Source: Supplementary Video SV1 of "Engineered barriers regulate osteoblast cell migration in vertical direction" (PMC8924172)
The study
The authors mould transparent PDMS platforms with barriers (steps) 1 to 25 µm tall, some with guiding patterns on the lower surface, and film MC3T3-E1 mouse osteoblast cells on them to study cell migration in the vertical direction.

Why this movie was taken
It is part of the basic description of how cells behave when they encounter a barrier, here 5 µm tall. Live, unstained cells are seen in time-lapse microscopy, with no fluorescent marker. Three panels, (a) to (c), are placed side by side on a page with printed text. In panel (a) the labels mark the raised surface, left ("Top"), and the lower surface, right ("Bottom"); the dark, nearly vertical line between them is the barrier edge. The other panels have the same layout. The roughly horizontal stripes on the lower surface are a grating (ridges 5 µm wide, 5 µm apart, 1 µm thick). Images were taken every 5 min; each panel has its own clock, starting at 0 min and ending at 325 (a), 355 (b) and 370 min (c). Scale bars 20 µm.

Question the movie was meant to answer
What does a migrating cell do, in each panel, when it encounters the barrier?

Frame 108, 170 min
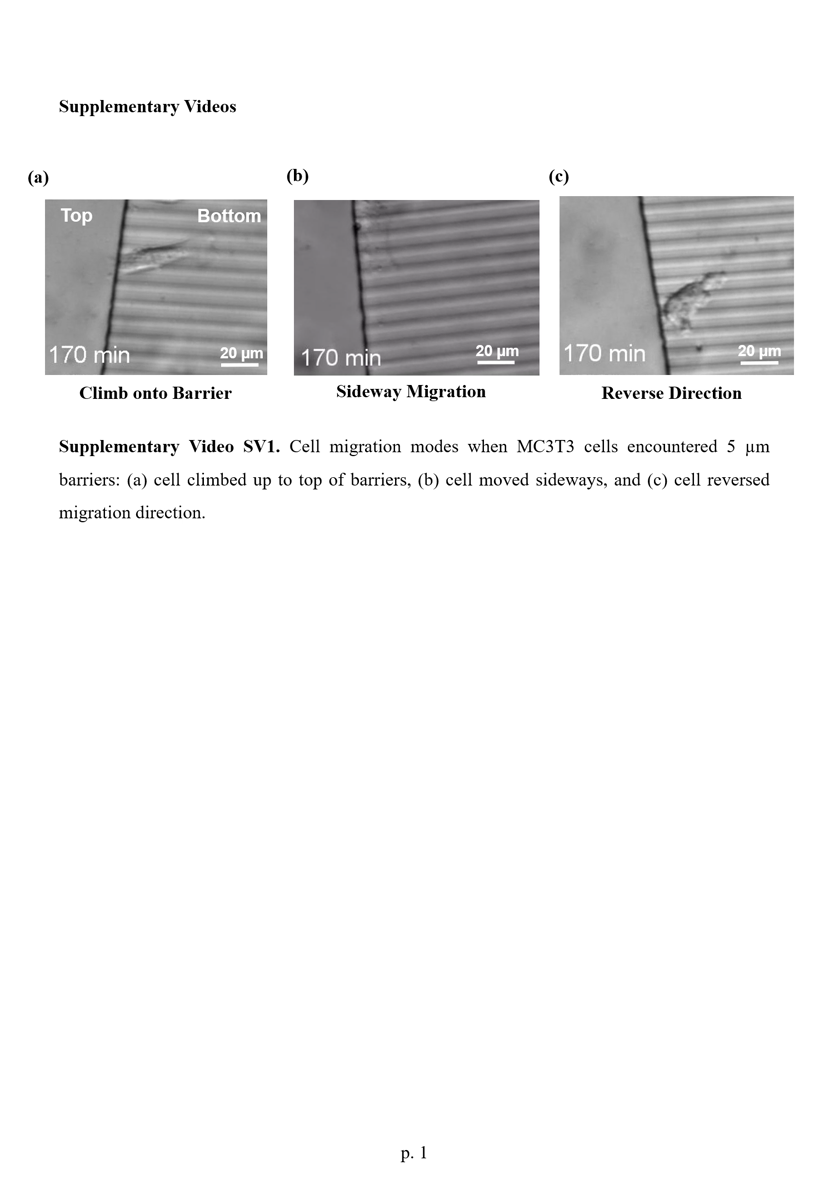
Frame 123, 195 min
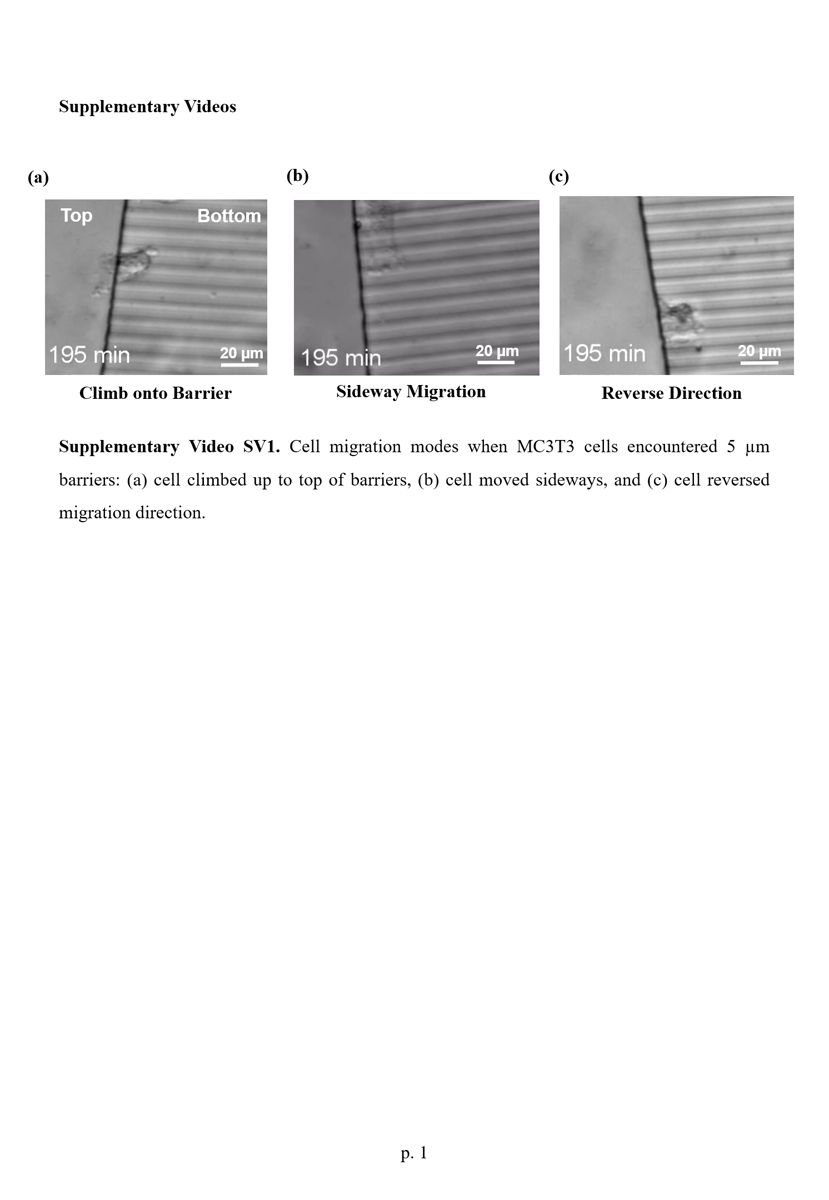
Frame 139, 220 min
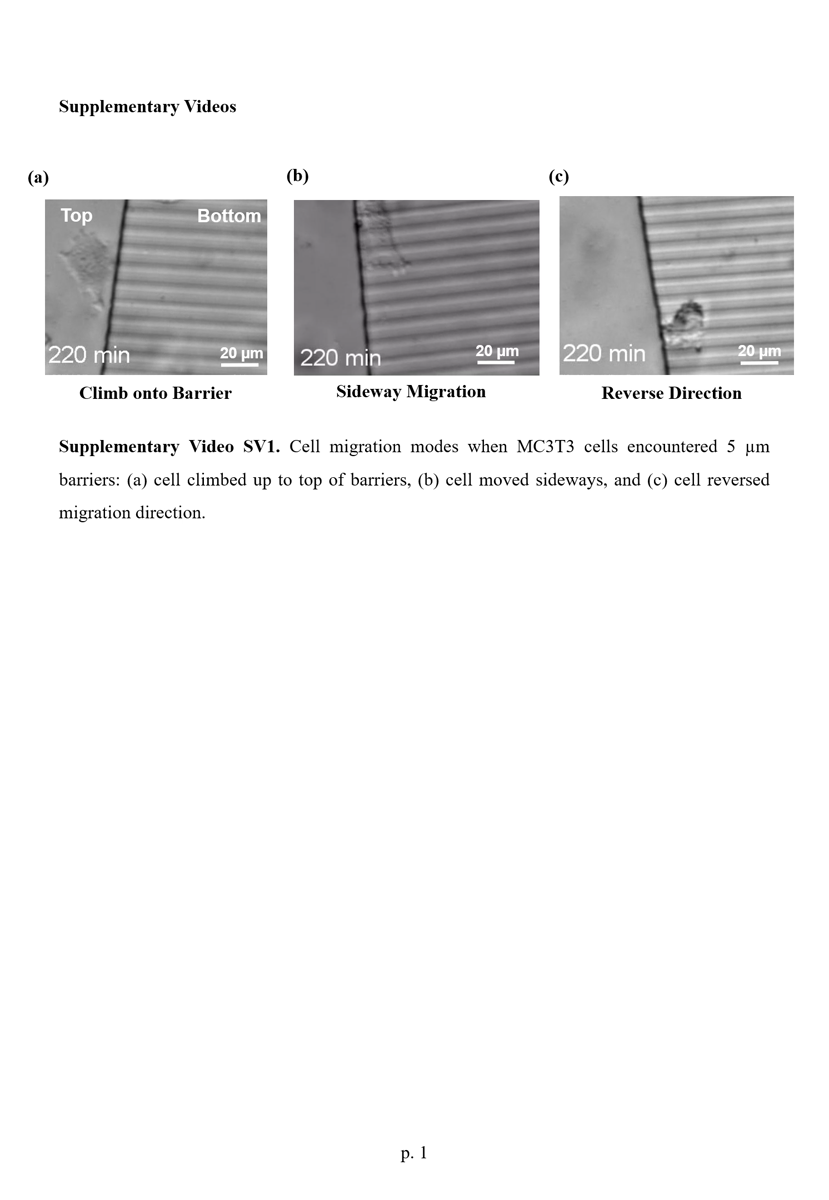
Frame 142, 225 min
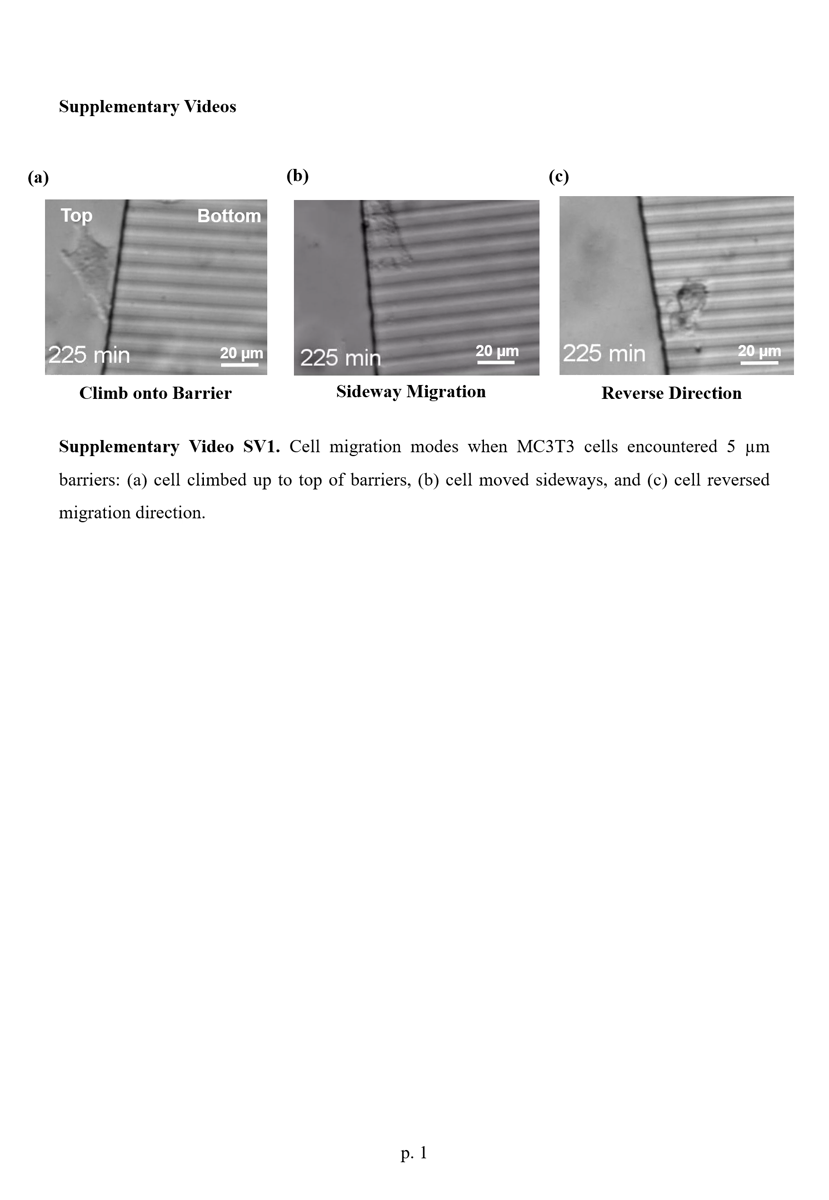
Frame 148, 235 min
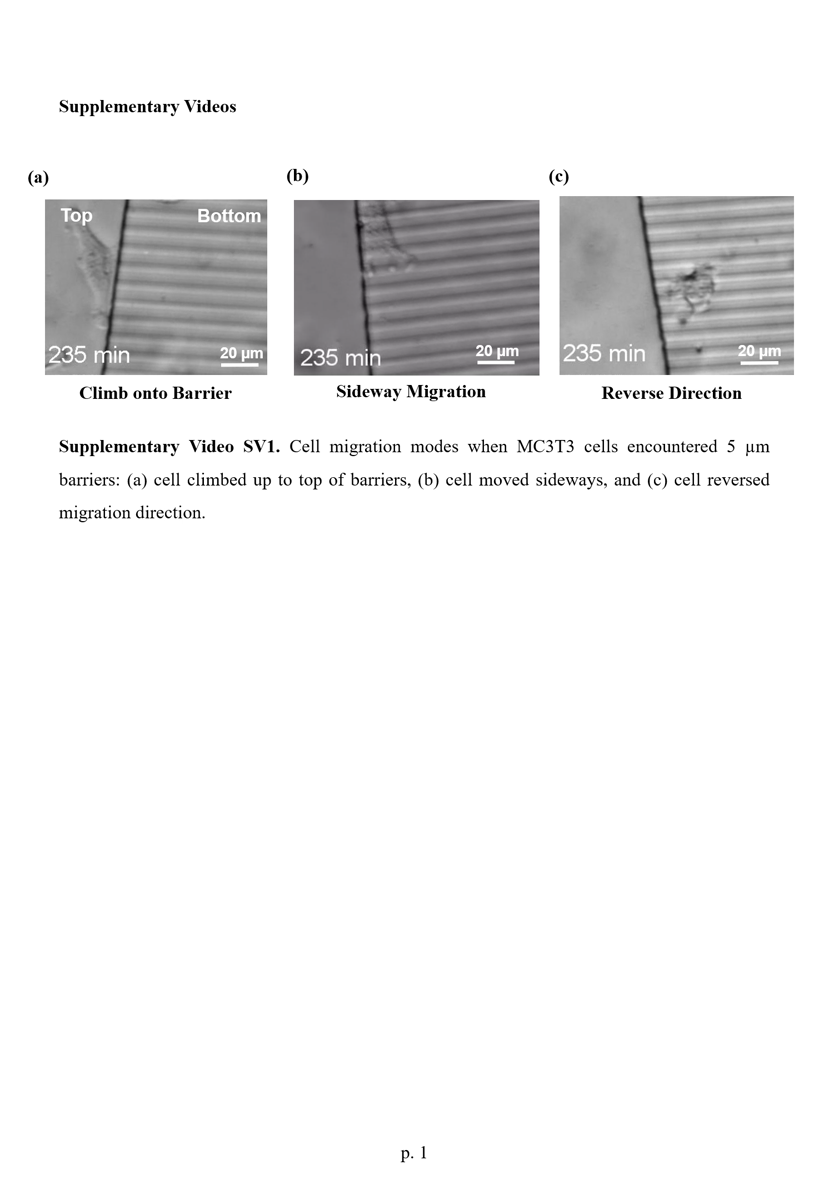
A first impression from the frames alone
The climb has two stages: a small foothold persists, then widens before the rear lets go. Seen: a faint front shows on top from about 150 min, draws in at 165-175 min, broadens to about 20 µm by 185 min, and only then does the tail shorten (195 min); nearly the whole cell is up by 215 min. The over-edge processes in (b) and (c) disappear within about 20 min without clear widening. Established: traction and rear release depend on adhesion strength at the front. Inference: the decision may depend on foothold width or maturation, rather than on whether the front can reach over 5 µm.

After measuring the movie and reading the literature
Climbing cell retries before pulling itself up
One bone cell climbing a 5 µm step put a small foot on top, nearly withdrew it, put down a wider one and only then let go behind, but a second cell in the same movie also made a wide foot and still fell back, so width alone does not decide the climb.

What speaks against the first reader's idea comes first. Of two wide footholds seen at the 5 µm step before the outcome, one led to a climb and one failed; the proposed order is clear in only 1 of 5 climbers; and no adhesion marker or perturbation exists to test cause.

The order in panel (a) is real. Each 5 min image is distinct. Nothing is detected on top at 140-145 min. A process 6-8 µm wide appears at 150-160 min, shrinks to 5-14 µm2 at 170-175 min, then a new front reaches 84 µm2 at 180 and 149 µm2, 25 µm wide, at 185 min, the same sequence at three thresholds. The tail then halves at 195 min, from about 47 to 22.5 µm, at all four thresholds tried, and is almost gone by 215 min; it lengthens beforehand, by an amount that depends on threshold. But the foothold hardly 'persists': only faint spikes are left at 170-175 min. It looks like a nearly failed attempt followed by a second one, unless a thin lamella was invisible.

The comparison with (c) was misread. The reversing cell covered 30-31 µm of edge and 180 µm2 at 140 min, then lost it by 160 min. The images show two stout prongs, so a single broad sheet might still behave differently. The sideways cell made only narrow, brief processes.

Four more climbers were examined. At 25 µm (SV2b) a narrow foothold was held about 20 min and widened nearly together with rear shortening. On slopes (SV3a, SV3b) a front was up before the rear let go. At 10 µm (SV2a) faint processes came and went, the tail was lost by 400 min, and a broad front appeared only at 425 min. So a front precedes rear release in 4 of 5 climbers, and width is neither sufficient nor always first. Lifetime fits little better: a lost foothold is short-lived by definition, and SV2b's narrow stage was no longer than the failed one.

The paper already gives the general sequence, top adhesion then body and nucleus, and shows lamellipodia on top. It plots climbing percentage and total time, not foothold dynamics. The nearest other work opened does not test foothold width or lifetime either.

Best reading, about 80%: ordinary probing and rear release at a step edge. Seen: order and sizes in a few cells. Untested: why one protrusion is kept. The residue is two single-cell details.

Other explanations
1. Foothold width is the decision (first reader): about 5%. Against: of 2 wide footholds at 5 µm, 1 failed, with larger area at 140 min than (a) at 185-195 min; SV2b starts narrow and SV2a loses its tail before a broad front. For: (a) did widen before release; the (c) front was two prongs, so a single broad sheet is not refuted.
2. Foothold lifetime or maturation: about 30% as a contributor. For: the (c) foothold failed after about 20-25 min; the second one in (a) and the fronts in SV2b and SV3b lasted until release. Against: SV2b's narrow stage lasted only about 20 min, like the failure; the SV2a probes were brief and it still climbed; a retracted foothold is short-lived by definition; no adhesion marker.
3. Cell elongation or polarity decides, the foothold being a readout: about 30% as a contributor. For: (a) is stretched along the ridges, (c) is compact (by eye). Against: one cell each; SV2a had rounded up before it rose.
4. Optical artefact: under 10% for the main order. Pre-contact zeros and several thresholds argue against it, but a thin lamella could be missed at 165-175 min and the 3 µm next to the edge was excluded.

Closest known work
Nearest: PMC8924172 (source, opened): same cells and general order, from fixed cells; no foothold dynamics. PMC13413221 (opened, passages): MC3T3-E1 on sloped steps; protrusions make contact going up, rapid rear retraction going down; no width or lifetime test. PMC5599526 (opened, passages): T cells at 5 µm ramps; about 70% fail sharp edges, Arp2/3 or MLCK inhibition lowers climbing; a weakly adherent cell type. PMC7286507 (opened, passages): sidewall contact and protrusion length limit traversal by tumour cells. PMC4167701 and PMC8942371 (opened, only abstract-level passages returned): adhesion maturation tied to lamellipodium cycling; probing by protrusion-retraction cycles. PMC10881163, PMC2684528 (search abstracts only): transient fibroblast protrusions with abrupt rear retraction; protrusions must hold while the rear retracts. Left as new: only two single-cell details, the near-withdrawal in (a) and the wide failed foothold in (c).

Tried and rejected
The first top-strip measure used a whole-movie median and gave false signal in (b) at early times; replaced by references from frames with no cell on top, with three thresholds. First SV2b measure had the wrong edge position; after refitting, foothold spans are still 9-17 µm where the eye sees about 5 µm, and ridge-side area is unreliable, so SV2b order rests on images. SV2a was first judged on every second image; the full series confirms tail loss first. SV3a and SV3b widths were not measured; SV3a has a slope and no sharp lower edge, and shows no narrow stage by eye. Width as predictor rejected by (c). Eight searches found no test of step-top foothold width or lifetime.

